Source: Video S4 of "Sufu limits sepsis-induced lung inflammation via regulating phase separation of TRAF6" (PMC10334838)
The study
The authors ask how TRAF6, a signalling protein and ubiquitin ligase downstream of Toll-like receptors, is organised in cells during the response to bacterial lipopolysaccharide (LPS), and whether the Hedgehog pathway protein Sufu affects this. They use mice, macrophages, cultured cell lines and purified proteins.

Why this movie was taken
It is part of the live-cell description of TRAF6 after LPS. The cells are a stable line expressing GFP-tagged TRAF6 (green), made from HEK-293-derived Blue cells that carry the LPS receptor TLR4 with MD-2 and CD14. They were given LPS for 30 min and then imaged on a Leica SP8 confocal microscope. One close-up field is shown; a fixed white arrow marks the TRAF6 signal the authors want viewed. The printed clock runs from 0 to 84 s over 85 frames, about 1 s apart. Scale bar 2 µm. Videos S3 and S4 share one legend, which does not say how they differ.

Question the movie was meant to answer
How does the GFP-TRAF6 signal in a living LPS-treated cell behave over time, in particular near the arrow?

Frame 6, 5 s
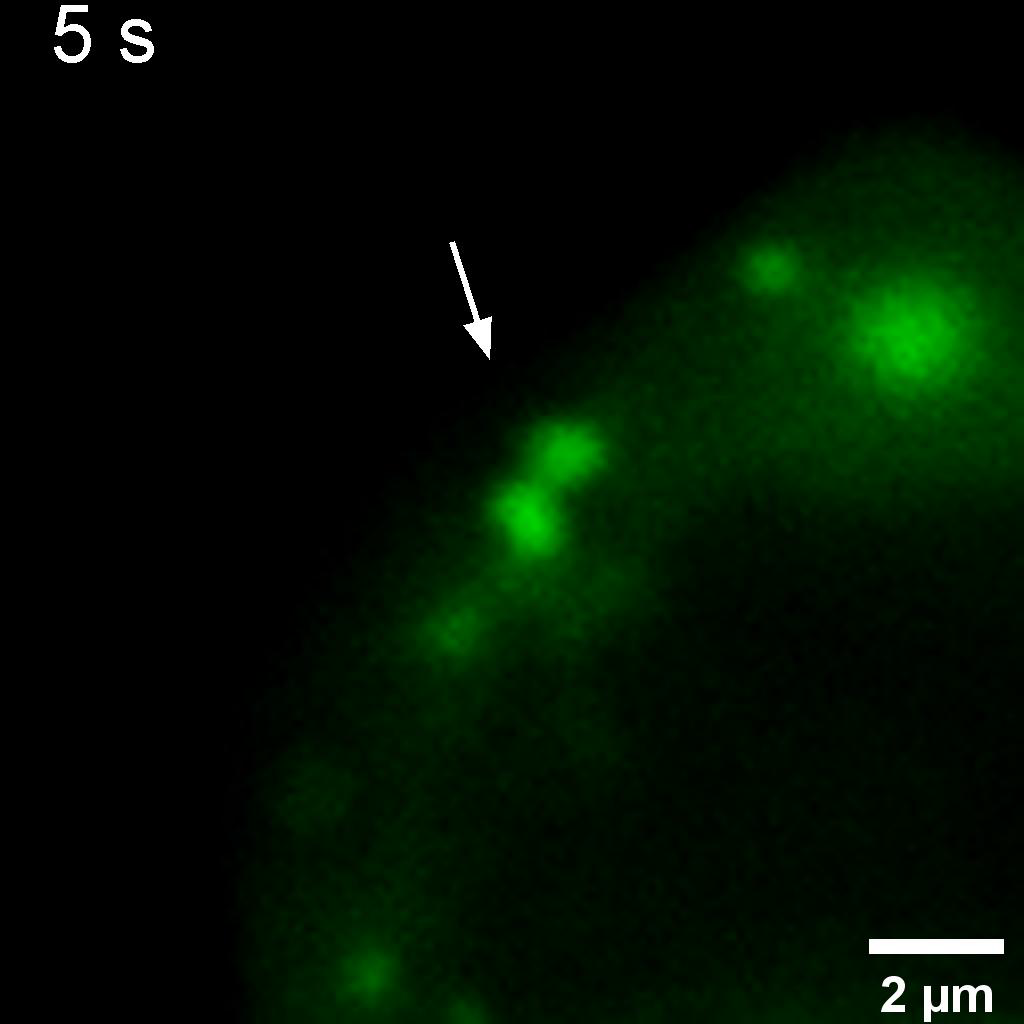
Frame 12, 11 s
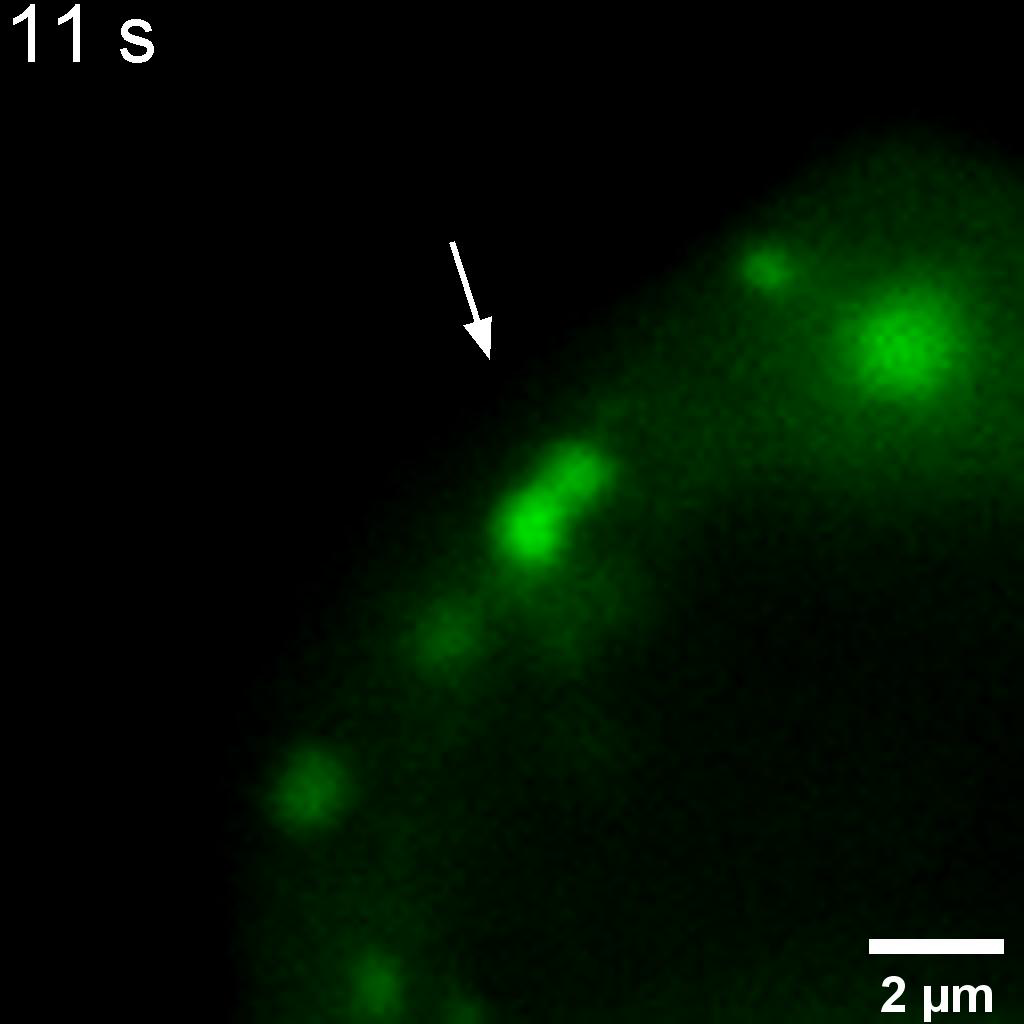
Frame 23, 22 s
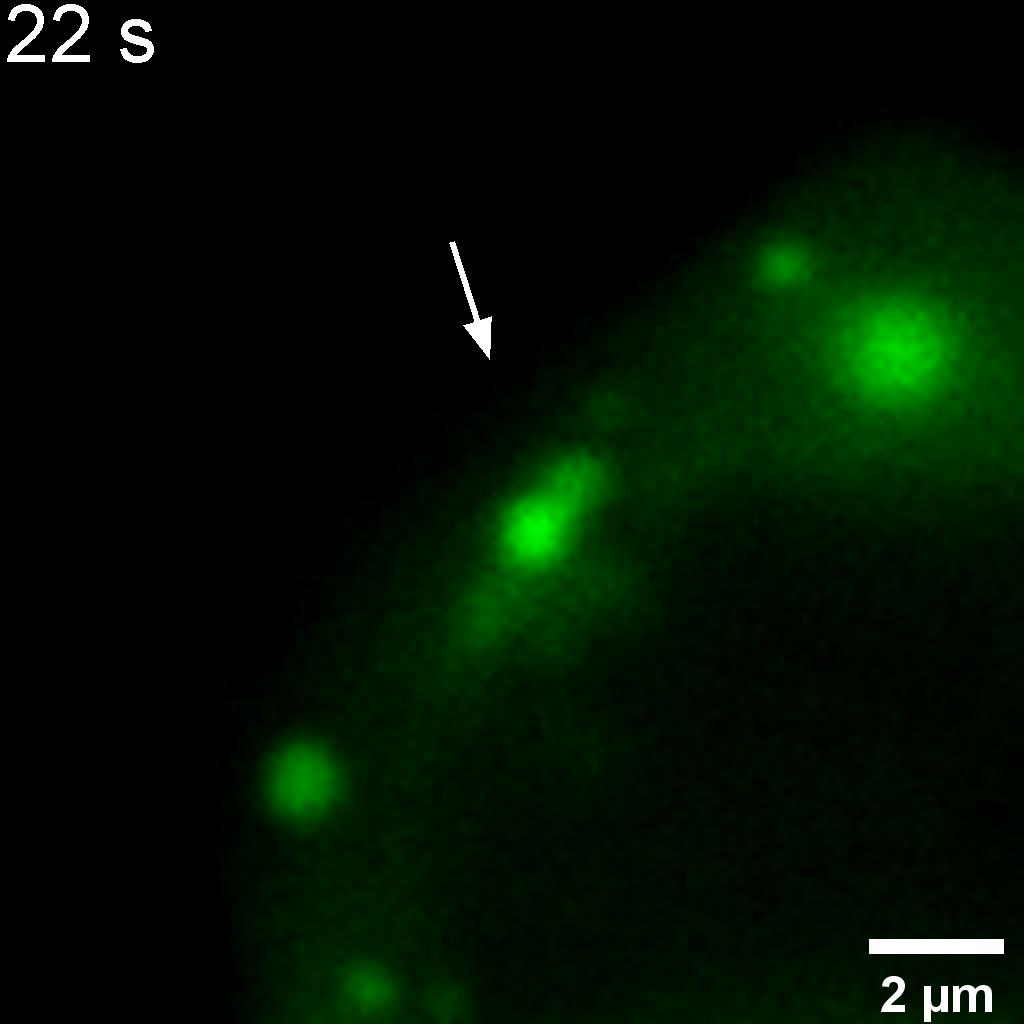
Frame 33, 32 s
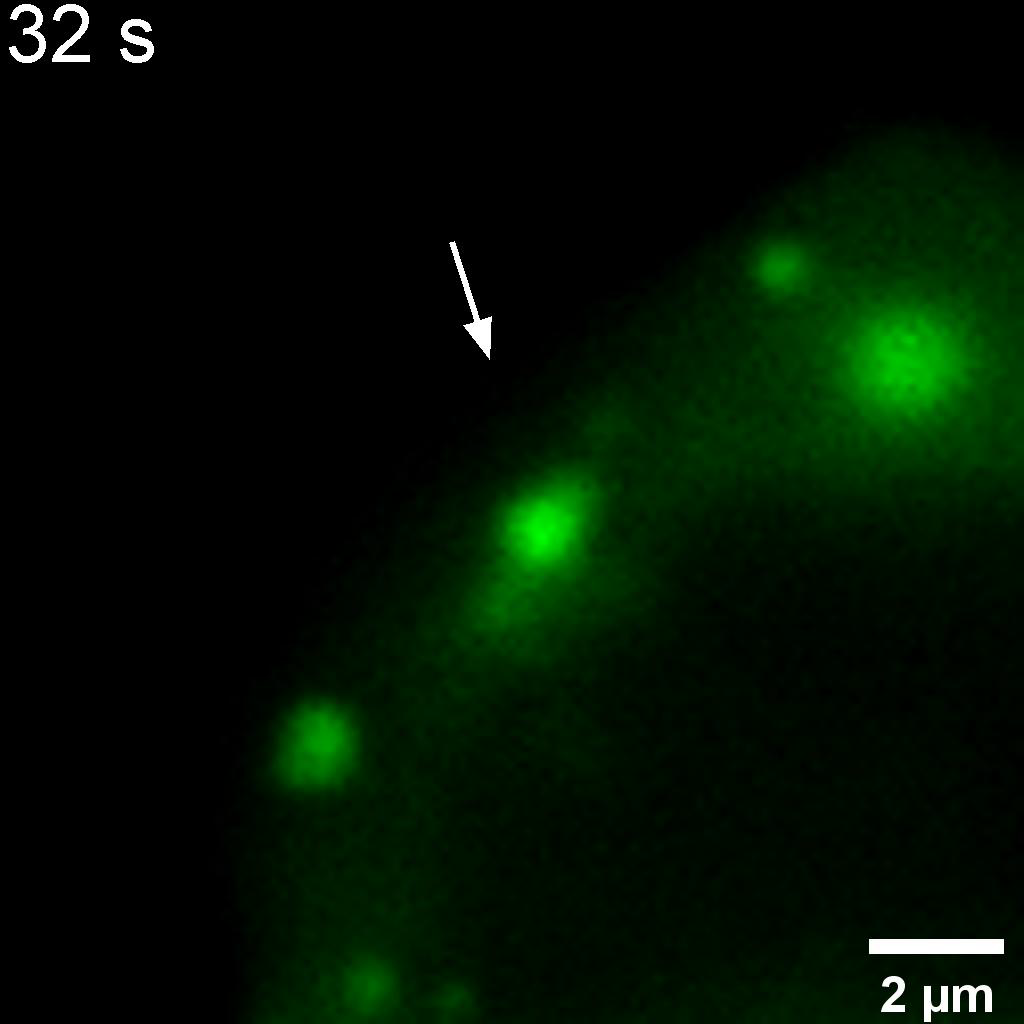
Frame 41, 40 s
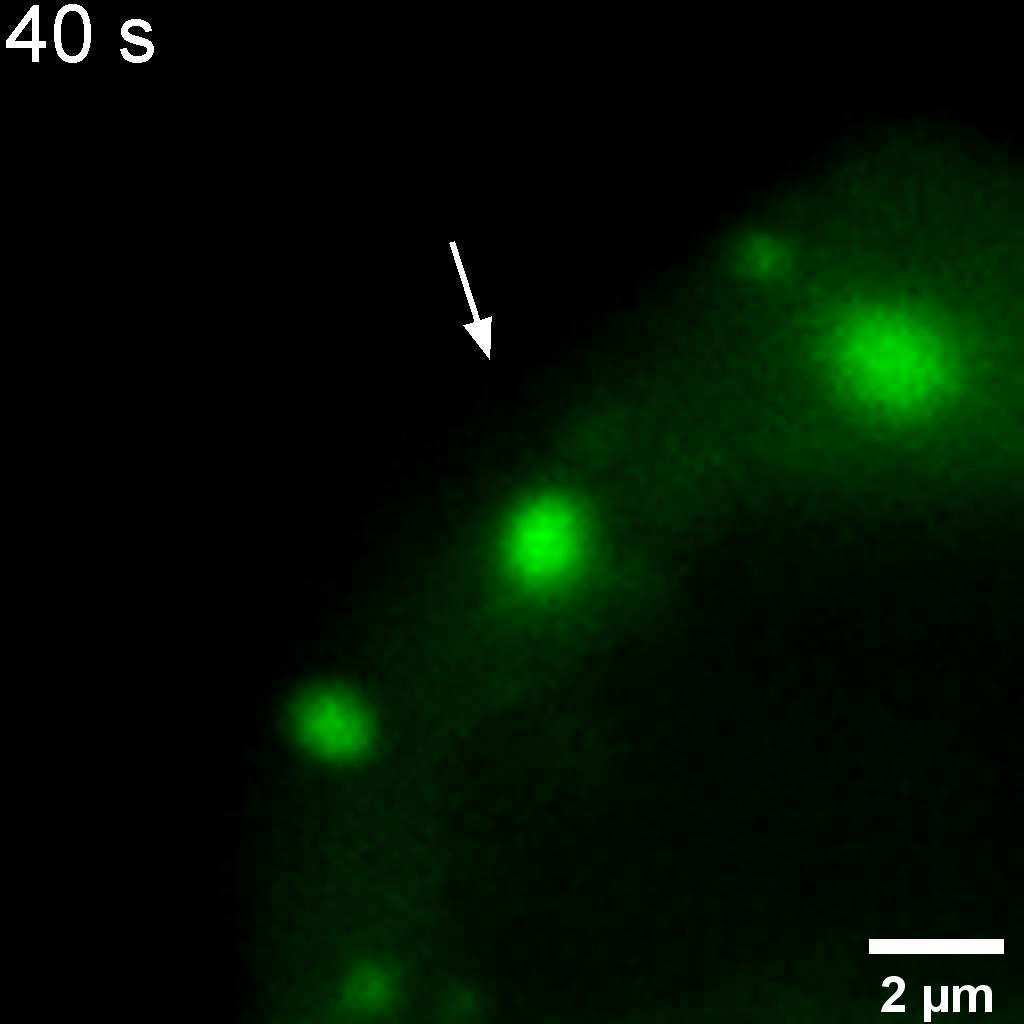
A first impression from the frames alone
The merger is one-sided: the upper TRAF6 lobe narrows and drains while the lower one brightens and widens. Seen: two bodies of similar size touch at about 4-5 s. The upper lobe then thins to a shoulder (12-26 s) and a taper (32 s), while the lower lobe becomes brighter than either starting body. By 39-40 s one nearly round, wider body remains, and summed signal was nearly unchanged while the lobe shortened. Knowledge: two equal liquid droplets of the same material normally broaden a neck and relax symmetrically at constant density. Inference: one-sided drainage suggests the lobes differed in density, viscosity or surface tension, or that TRAF6 moved down a pressure or chemical-potential difference. Tilting explains the dimming and shortening, but the widening less well. Stacking in depth remains possible and could also raise peak brightness.

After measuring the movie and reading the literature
Two TRAF6 droplets merge unevenly in one plane
In one pair of TRAF6 droplets the upper one fades while the lower brightens slightly as they join, but a single optical slice cannot tell one-way draining from movement in depth, and a neighbouring pair in another movie shows similar one-sided fading without joining.

What cannot be tested comes first: this movie is one optical plane and one colour, so neither the depth of each droplet, nor its volume, nor its material properties can be measured. The claim rests on one event in one cell.

After LPS, GFP-TRAF6 gathers into micrometre-sized bodies that the authors regard as liquid droplets. Two of them meet beside the arrow. The uneven look is real. They begin nearly equal in fitted size and signal; then the upper one dims from 153 to about 106 by frame 27 and below 60 by frame 35, while the lower peak rises about 16%. 'Narrowing' is mostly fading, about 10% in width, and the lower one widens only after frame 30, when a third faint body slides into its foot.

No difference in material is needed. Modelled equal spheres of constant density brighten and widen by similar amounts simply by merging. A tilt of about 40 degrees reproduces the dimming and shortening; draining reproduces these and the lower lobe's rise. A useful control came from Video S2: one of two neighbouring bodies fades from 242 to 146 while both stay separate to the last frame. One-sided fading therefore does not by itself show drainage. The other arrowed fusion, in S3, shows no draining before absorption, though its droplets are unequal. Four other movies, sampled at 16 frames each, show no clear completed fusion.

Evidence against my preferred reading, slow fusion with some tilt and a third participant: bright signal around the pair rises to frame 40, which does not look like loss out of focus, and the lower lobe rises more than tilt predicts. Fitted flux and thresholded signal disagree, so where the upper lobe's signal went is not settled. The product also re-elongates along a rotated axis late in the movie, so complete rounding is not shown and stacking without fusion stays possible.

A side result concerns timing. A separate body is bleached between frames 5 and 6, as in S3. Five frames, a bleach and eighty frames at 1.5 s is the paper's FRAP protocol, and the figure's 7.5 s equals five such steps. The 84 s clock probably understates time by a third; this is inference.

The paper shows this fusion in Figure 5F without describing asymmetry; Figure 6 and Supplementary Figures 4 and 5 do not address it. The nearest other paper opened reports TRAF6 droplet fusion and fission. This is an ordinary variant of known fusion.

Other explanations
A. Stacking in depth without coalescence (0.15). For: dimming and shortening; product re-elongates along a rotated axis; S2 fading without fusion. Against: full stacking predicts unchanged width and flux 0.53-0.65 of start, but width grows and box loss is only 7%, within background change.
B. True one-sided drainage of the same material by Laplace pressure (0.17). For: drain model gives upper fall, lower rise, little spacing change; bright signal is not lost. Against: near-equal starting lobes leave little driving pressure; fitted flux loss is not matched by lower-lobe gain; not seen in S3.
C. Lobes differing in density, viscosity or tension, or chemical-potential flow (0.06). For: lower lobe slightly brighter at start. Against: focus explains that; brightening does not need it; 0 further examples; no material measurement exists.
D. Bleach or splice artefact (0.02). The bleach hit another body; no splice.

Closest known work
PMC10334838 (source, opened by passages and figures): same event presented as fusion; one-sidedness not described.
PMC10865109 (opened by passages): nearest known. mCherry-TRAF6 droplets in 293T cells fuse and relax into larger ones and undergo fission; TRAF6 FRAP 20-60% in 5 min. Same protein and event class; different stimulus; no per-lobe asymmetry in passages read. What is left as new: only the per-lobe description of one event.
PMC8514506 (opened only around size words): in vitro fusion governed by shear relaxation; not TRAF6.
PMC8924231, PMC11788481, PMC12636018 (not opened; search openings only): arrested or partial coalescence; leads for the non-round end state.

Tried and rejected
First four-Gaussian fit with wrong starting positions discarded. The 'LL ref' ellipse fit locked on another body; the fixed box of a check loses the bleached body after about f30; both used only where valid. S3 ellipse fit has high residual from arrow and neighbour and is not relied on. A check crop missed the S2 pair; repeated in a check. S2 arrowed-pair peaks were disturbed by the arrow and are not used; S2 left-body peak is near clipping, so whether it gained cannot be told. Forward model assumes PSF and radius and tests plausibility only. My earlier argument that 7% loss could mean up to a quarter of pair flux is withdrawn: background references change as much. Searches (18-20, 25, 26, 29-31) found no direct report of one-sided condensate draining: weak evidence of absence.

